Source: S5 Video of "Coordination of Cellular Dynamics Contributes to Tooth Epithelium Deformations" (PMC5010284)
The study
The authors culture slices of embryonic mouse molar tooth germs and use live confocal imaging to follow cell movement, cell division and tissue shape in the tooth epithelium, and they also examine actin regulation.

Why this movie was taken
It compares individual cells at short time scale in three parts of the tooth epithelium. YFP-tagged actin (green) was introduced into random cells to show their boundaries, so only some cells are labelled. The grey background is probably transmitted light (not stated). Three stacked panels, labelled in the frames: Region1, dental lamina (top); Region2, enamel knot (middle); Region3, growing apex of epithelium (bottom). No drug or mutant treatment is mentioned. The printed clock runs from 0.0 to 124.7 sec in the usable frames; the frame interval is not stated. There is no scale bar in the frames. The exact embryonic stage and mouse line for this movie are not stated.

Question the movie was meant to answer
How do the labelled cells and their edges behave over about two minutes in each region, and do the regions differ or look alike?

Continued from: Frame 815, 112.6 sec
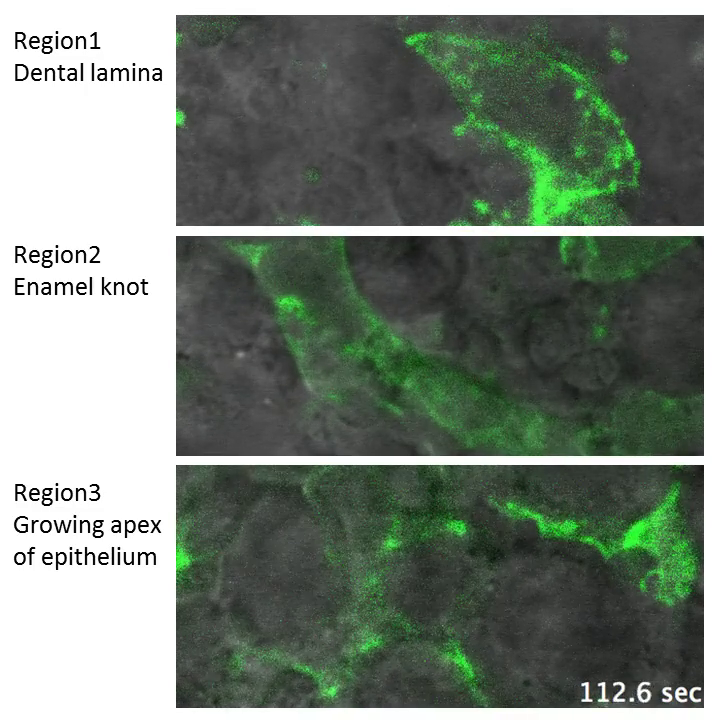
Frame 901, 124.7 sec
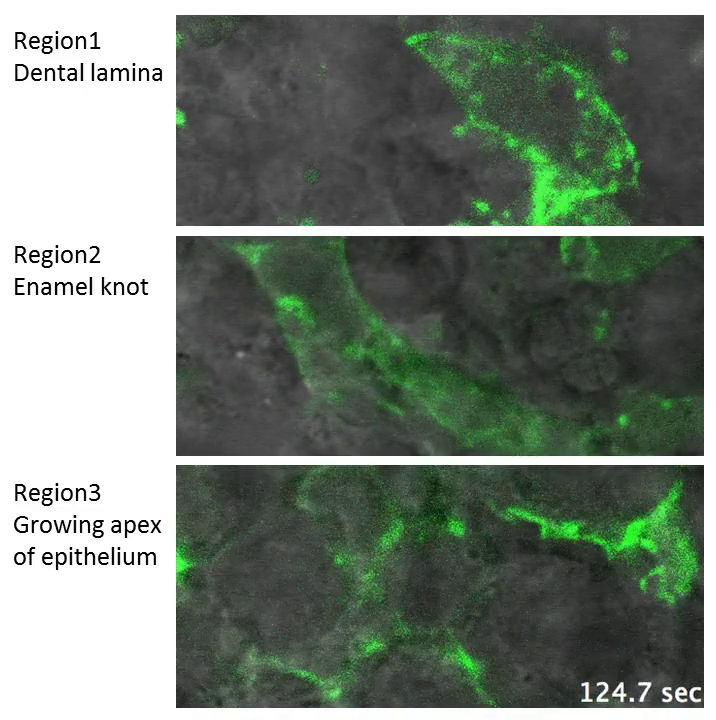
The apex cells keep remodelling, and YFP-actin gathers along their contacts. On the faintly labelled cell, a short spot beside the smaller unlabelled neighbour lengthens into a strand from about 117 sec, and a separate spot sharpens on the opposite margin. By 122-125 sec these converge in a Y shape, while diffuse signal below thins and the large rounded neighbour becomes more angular again. Probably the labelled cell is being squeezed into a narrow wedge as actin builds up at its junctions, though a tilted border coming into focus could look similar.

The beaded process keeps roughly the same reach, but its link to the cell body becomes thicker and straighter, again arguing against severing. Inside the body, the hooked actin strand persists, and a new short strand forms beside the dense spot.

In the enamel knot, one labelled cell gains a second actin spot, on its margin, which appears at about 115 sec and grows dense by 122-125 sec, and the travelling spot creeps still closer to the stationary one. Its actin is therefore not static, but outlines there and in the lamina persist. Over two minutes, visible reshaping is strongest at the apex; with few labelled cells, possible focus changes and a displaced field there, this is suggestive of a regional difference, not proof.

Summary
Tooth epithelial cells hold together through junctions backed by cortical actin. In epithelia generally, actin turnover, myosin tension and neighbour pressure remodel cell edges. Here YFP-actin marks the edges of a few cells, without identifying the force.

The dental lamina cell keeps its tapered outline, dense actin patch and most cortical spots from 0.0 to 124.7 sec, although its signal slowly fades, probably by bleaching. The enamel knot cells also keep their outlines and end-to-end contact, while smaller actin structures change. The walls of a flank ring thin until it looks like an arc under a persistent dense cap; a tiny actin-tipped peg leaves one cell's margin at about 80-85 sec and its tip travels toward a stationary spot; and new spots appear in another cell from about 97 sec.

At the growing apex, a labelled cell's lobe lengthens until about 41 sec, then is pinched into a corner between rounded neighbours by 45-48 sec. A beaded process retracts, extends and retracts again by 62 sec. Two whole-field jumps at 63.0-63.4 and 64.6-65.0 sec then carry the cells passively. They are equal in direction and nearly in size, so a stage move is more likely than slipping tissue. Afterwards neighbours change between angular and rounded, the process extends by 112.6 sec, and actin gathers along cell contacts by 124.7 sec.

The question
The movie answers this partly. All three regions have actin-rich edges, but visible edge movement over two minutes is strongest at the apex. Over steps of about 15 sec, the YFP-actin pattern stays almost identical in the lamina and enamel knot (correlation about 0.99) but less so at the apex (about 0.85-0.94). The 0.0, 32.1 and 47.9 sec frames show the apical lobe form and become a corner, and the 80.9 and 124.7 sec frames show its contacts rearrange. The same frames show nearly fixed outlines in the lamina and enamel knot, with local actin activity in the latter.

The regional difference is not established: each region offers only a few labelled cells in one slice, focus may vary, and the apex field was displaced. The reversals before 63 sec are the best evidence for real apex activity. Two minutes is too short to show net migration or tissue growth.

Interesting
1. The apex cell's lobe expands with dim, diffuse actin at its front, then becomes an actin-rich corner within a few seconds of its furthest reach. Blebs of other cells usually take one to two minutes to retract [PMC4632591], and a neighbour closes in as the lobe narrows, so moulding by neighbours seems more likely than a bleb cycle. My confidence is low to moderate. A membrane marker with a myosin reporter, imaged in fast z-stacks, and acute myosin inhibition could separate these.

2. The beaded process reverses length, by roughly a sixth, and its link to the cell body repeatedly fades and returns. It may be a probing protrusion with a changing actin neck, or a sheet-like margin tilting through focus. I am fairly confident that its visible length fluctuates, but not what it is. Membrane-labelled z-stacks would show its shape, and Arp2/3 or formin inhibition would test how it is driven.

3. Enamel knot cells rearrange actin inside nearly fixed outlines, and one sends an actin spot away from its margin. The spot moves steadily while the spot it approaches stays still, so it is not drift of the field; it could be the tip of a very thin protrusion or a released vesicle. The ring's walls lose far more signal than its cap, so bleaching alone is unlikely, but a small focus change could mimic that part. My confidence is moderate for the moving spot and low for the ring. A membrane label in z-stacks would show whether a shaft joins the spot to its cell, and laser cutting of junctions would compare tension between regions.

